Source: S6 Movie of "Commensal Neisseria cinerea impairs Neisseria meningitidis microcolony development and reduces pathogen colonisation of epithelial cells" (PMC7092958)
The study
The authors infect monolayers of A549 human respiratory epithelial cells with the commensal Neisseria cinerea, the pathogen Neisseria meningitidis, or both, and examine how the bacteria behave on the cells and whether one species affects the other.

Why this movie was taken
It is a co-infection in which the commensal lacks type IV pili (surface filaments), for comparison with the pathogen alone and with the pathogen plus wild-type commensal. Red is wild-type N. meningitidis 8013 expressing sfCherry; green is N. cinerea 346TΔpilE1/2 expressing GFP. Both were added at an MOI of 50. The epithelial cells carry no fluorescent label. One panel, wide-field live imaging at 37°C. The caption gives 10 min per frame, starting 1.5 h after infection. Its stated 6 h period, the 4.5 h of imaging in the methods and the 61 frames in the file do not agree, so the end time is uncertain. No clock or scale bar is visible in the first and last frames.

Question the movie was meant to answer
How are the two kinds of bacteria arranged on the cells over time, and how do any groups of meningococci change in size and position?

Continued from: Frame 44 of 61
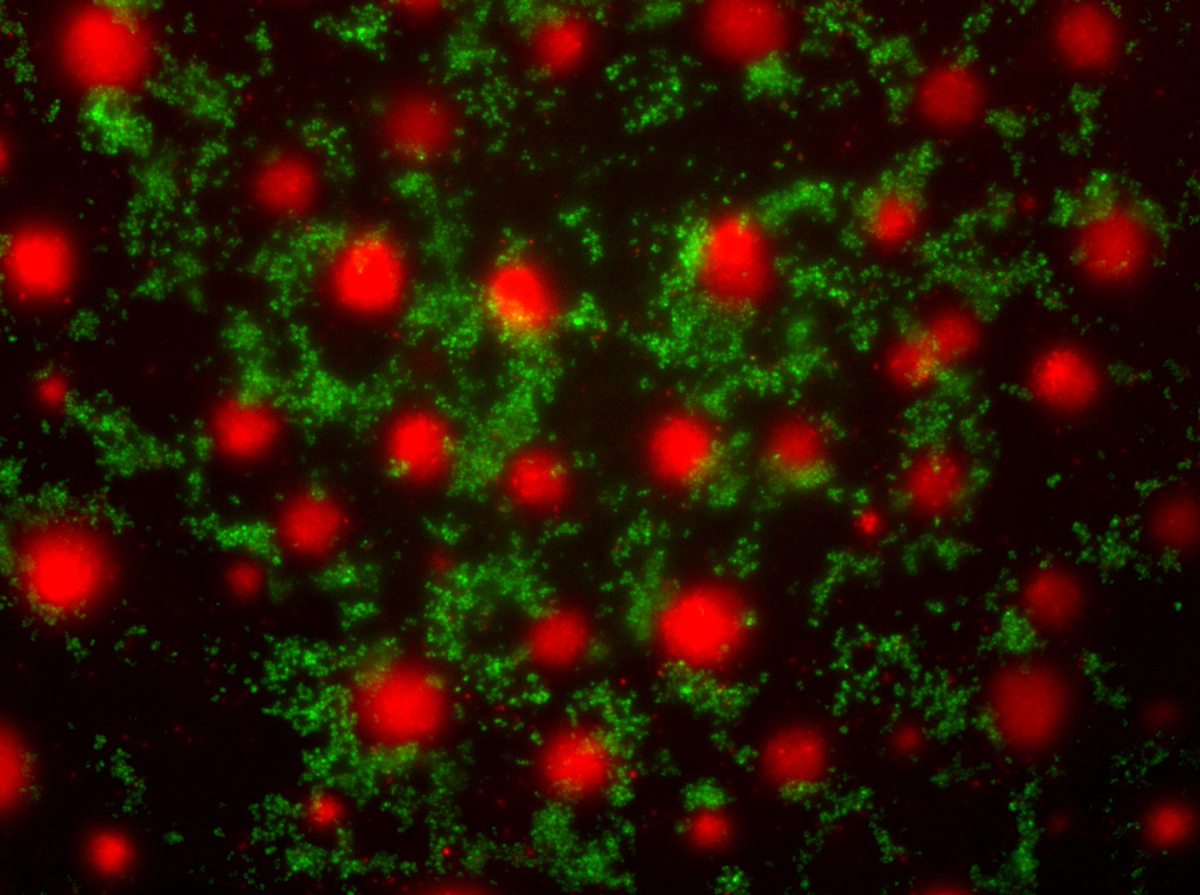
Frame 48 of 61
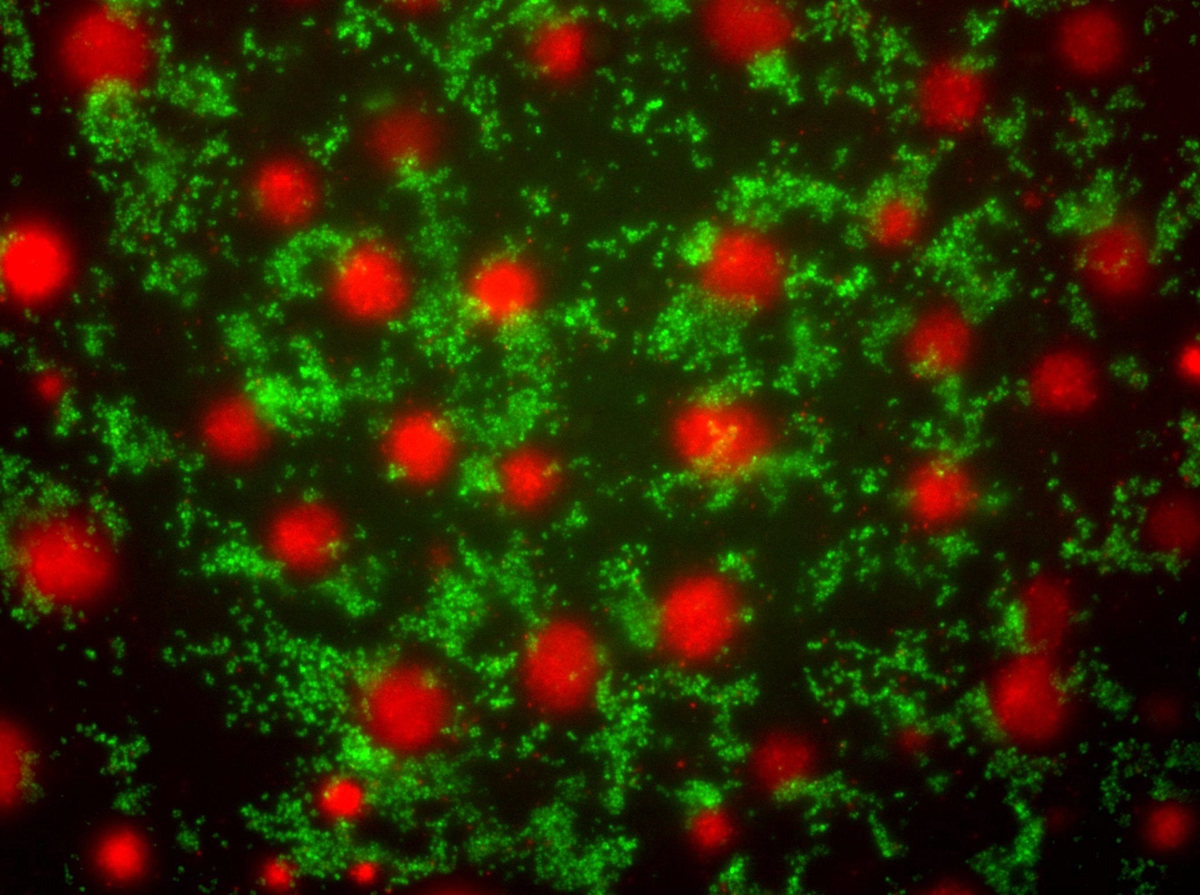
Meningococci keep consolidating their microcolonies, with four pairs becoming single bodies in 40 min. The two-lobed pair at right fuses within 10 min and then rounds up, confirming that it was a fusion starting. Left of centre, a colony stretches toward a small neighbour as it vanishes, then rounds. Right of centre, two long-separate colonies become one oval body between frames 46 and 47. Below the centre, two others draw slightly closer before coalescing in the last 10 min. This slow approach and abrupt union fit pili pulling strongly once surfaces come within reach. At lower right, another pair now touches. Small newcomers at the lower and right margins continue replenishment.

N. cinerea again stays behind below the centre, where a strip of cocci beside the lower partner remains after that colony moves away. GFP cocci overlap the middle of the right-of-centre fusion, so some may be trapped between merging colonies, though stacking is equally possible. The GFP background rose, so brighter patches do not establish growth.

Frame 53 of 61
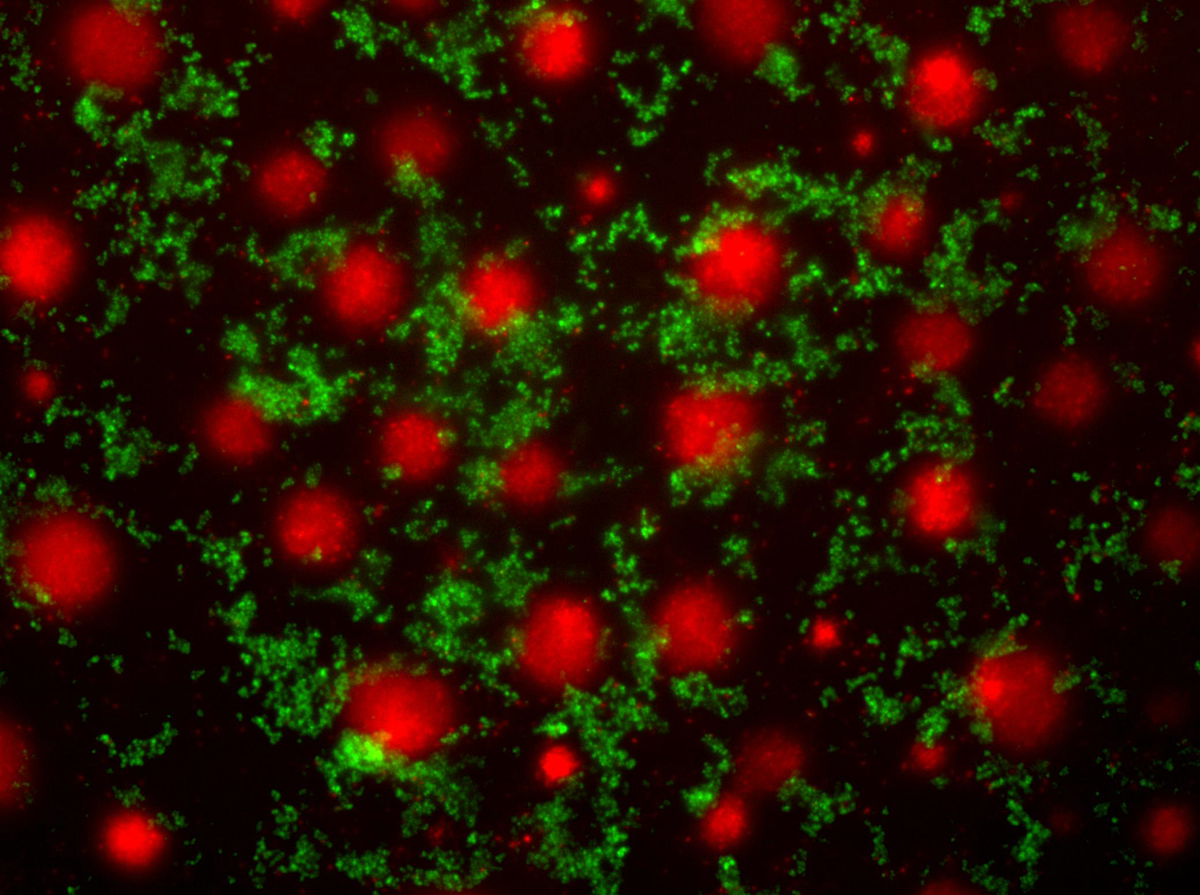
Meningococci are still fusing, and bright newcomers now act as natural tracers of rearrangement. At lower left, a small bright colony holds beside a large one for 10 min, then joins it within the next 10 as a sharply brighter lobe. Over the following 30 min the lobe spreads and softens and the body becomes a smooth oval, yet that side stays visibly brighter. The aggregate therefore changes shape faster than its contents even out; in gonococcal mergers two labelled partners likewise kept a mostly flat boundary [PMC6224386]. The touching pair at lower right elongates and rounds up. It then gains a bright lobe just as a nearby newcomer vanishes, a probable capture, though that newcomer may instead have moved to where a small colony now sits. Another arrives at upper right and is apparently absorbed within 10 min. Below the centre, a small colony keeps its size for 20 min, then more than doubles its area in the last 10, too fast for division and probably another capture or landing.

The N. cinerea clump between the lower-left partners stays almost in place but brightens, perhaps crowded as the partner passed. Its network looks more open, but the GFP background fell, so loss is uncertain.

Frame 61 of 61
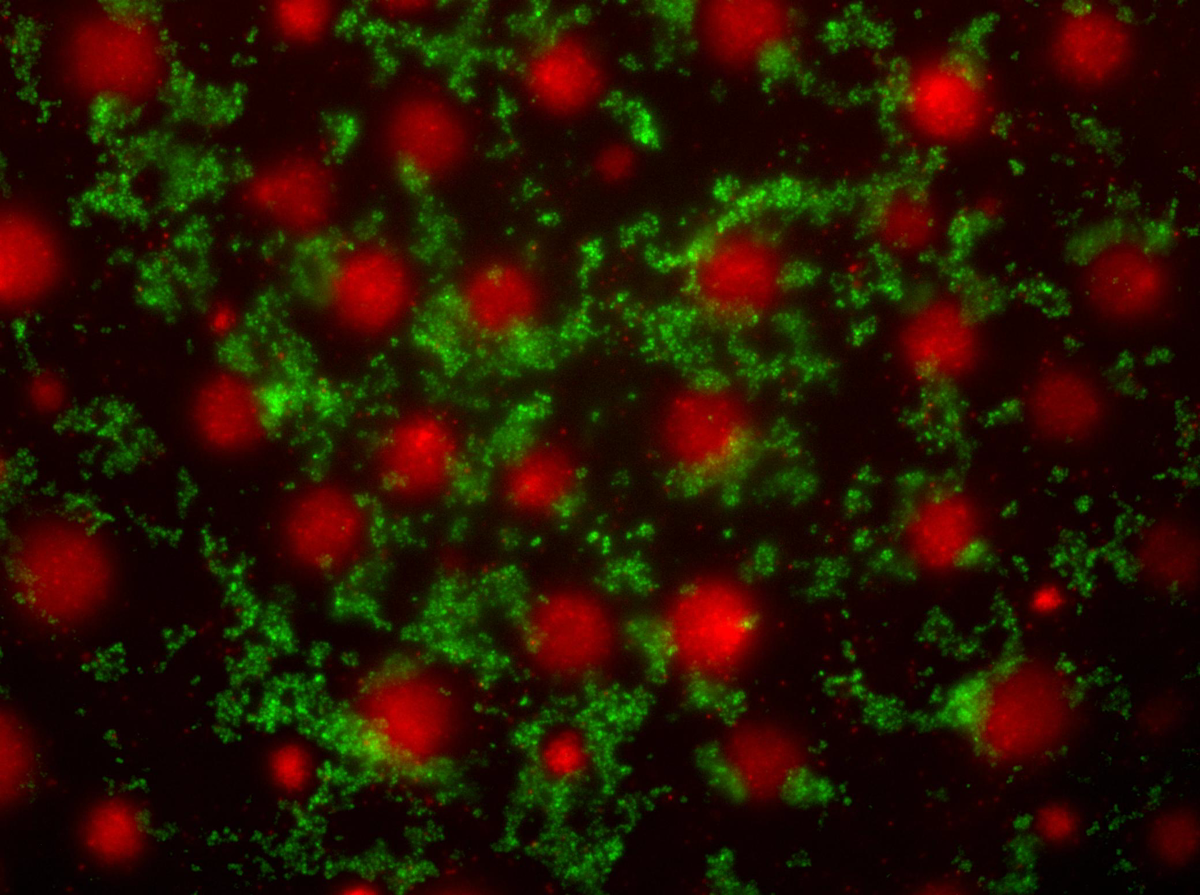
Meningococci keep coalescing to the end, leaving large, separate, round microcolonies. Below and right of centre, a small bright colony keeps its size for 20 min, then enlarges abruptly as it jumps closer to a large neighbour, which stretches toward it until they touch. Ten minutes later they are one bigger, brighter body, and after another 10 it is round, as expected if pili pull both partners together. The pair near the lower edge fuses within 10 min. At lower right, the bright lobe fades over about 30 min, by mixing or a focus change, and late on the same colony captures a small neighbour, reaching toward it as it vanishes. Newcomers still appear at left, lower left and right, so replenishment continues, and single meningococci remain scattered between the colonies.

N. cinerea stays attached: a GFP clump bordering the large partner barely moves and ends at the fused colony's edge. The clump beside the lower-right colony thickens just as that colony shifts toward it during the capture, so crowding is the likelier cause, although growth or blur may contribute. The pilus-less commensal therefore ends as an open network that neither blocks meningococcal fusion nor visibly joins it.

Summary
Meningococci carry type IV pili, which in other work bind, retract and hold cocci together. Here, wild-type meningococci went from sparse cocci and faint clusters (frame 1) to compact microcolonies by about 80 min of imaging, then to large aggregates by fusion and capture. The first clear fusion came at about 70 min (frame 8); fusions were frequent from about 170 min (frame 18) and continued to about 600 min by the caption's interval. That interval conflicts with the stated period: the pathogen-alone and wild-type co-infection movies hold 28 frames, matching 4.5 h, so this file runs on longer. Joined colonies often passed from two-lobed or oval to round within 10–20 min. Small newcomers kept arriving. Colonies numbered about 40 at frame 18, about 50 near frame 27, and 35–45 from frame 44 on as fusion overtook arrival. Single meningococci stayed scattered between them throughout.

N. cinerea without pilin genes attached as cocci and pairs, roughly tripled its resolved spots by frame 35, then held an open network, probably by division and further attachment. It formed no round aggregates and mostly stayed put when colonies moved.

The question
The movie answers the arrangement question clearly at the level of the monolayer. Most meningococcal signal lies in separate, rounded microcolonies, while the commensal forms an irregular network between and against them (frames 18, 30, 42 and 61). Typical colonies reach about one and a half times their frame-18 diameter, move, and fuse with neighbours (frames 24–26, 31–33, 44–48 and 53–61).

The answer is partial for mixing and mechanism. Wide-field overlap cannot separate commensals inside a colony from those above or below it, and pili and host cells are unlabelled. In the pathogen-alone movie meningococci also form round, fusing colonies, so the commensal is not needed for this. With wild-type N. cinerea, compact commensal clumps stick to meningococcal colonies as mixed lobes, which are absent here; this fits pili joining the species. At frame 28 this movie shows no shortage of colonies or colony area beside either control, but these are single fields displayed at different contrast, so a size effect remains unproven. Without a scale bar or certain clock, absolute sizes and rates are unavailable.

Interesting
1. Fused colonies round up within 10–20 min, yet a bright newcomer's side is still recognisable 30 min later (frames 50–53). Shape may relax faster than cocci mix, as in gonococcal mergers, where a mobile surface layer surrounds a much less mobile core [PMC6224386]. Rounding is well supported; slow mixing is moderately so, because focus and rolling may contribute. Merging differently labelled meningococci under confocal imaging, with and without the retraction motor PilT, would test it.

2. Established colonies enlarge in jumps. Between frames 18 and 29 the typical colony's area hardly changes in 10 min, and about one step in twenty, a jump of more than a quarter, gives most of the growth. Fusion and landing may therefore outweigh division, perhaps fed by suspended aggregates. Confidence is moderate: saturation early and dimming of large colonies later hide slow growth. Late newcomers are often brighter than large residents (frame 57), perhaps because old colonies bleach or lack oxygen for sfCherry maturation. Washing away suspended bacteria, tracking colonies and a second reporter would separate these.

3. N. cinerea is modestly enriched beside colonies, by roughly a fifth over random placement around frames 21–36, without a clear later rise. Shared host-cell sites, weak adhesion or crowding by moving colonies could explain it; at lower right a clump thickens as a colony shifts toward it (frames 59–61). Confidence is low to moderate in one field. Confocal volumes with a host-cell label and division reporter would distinguish these.

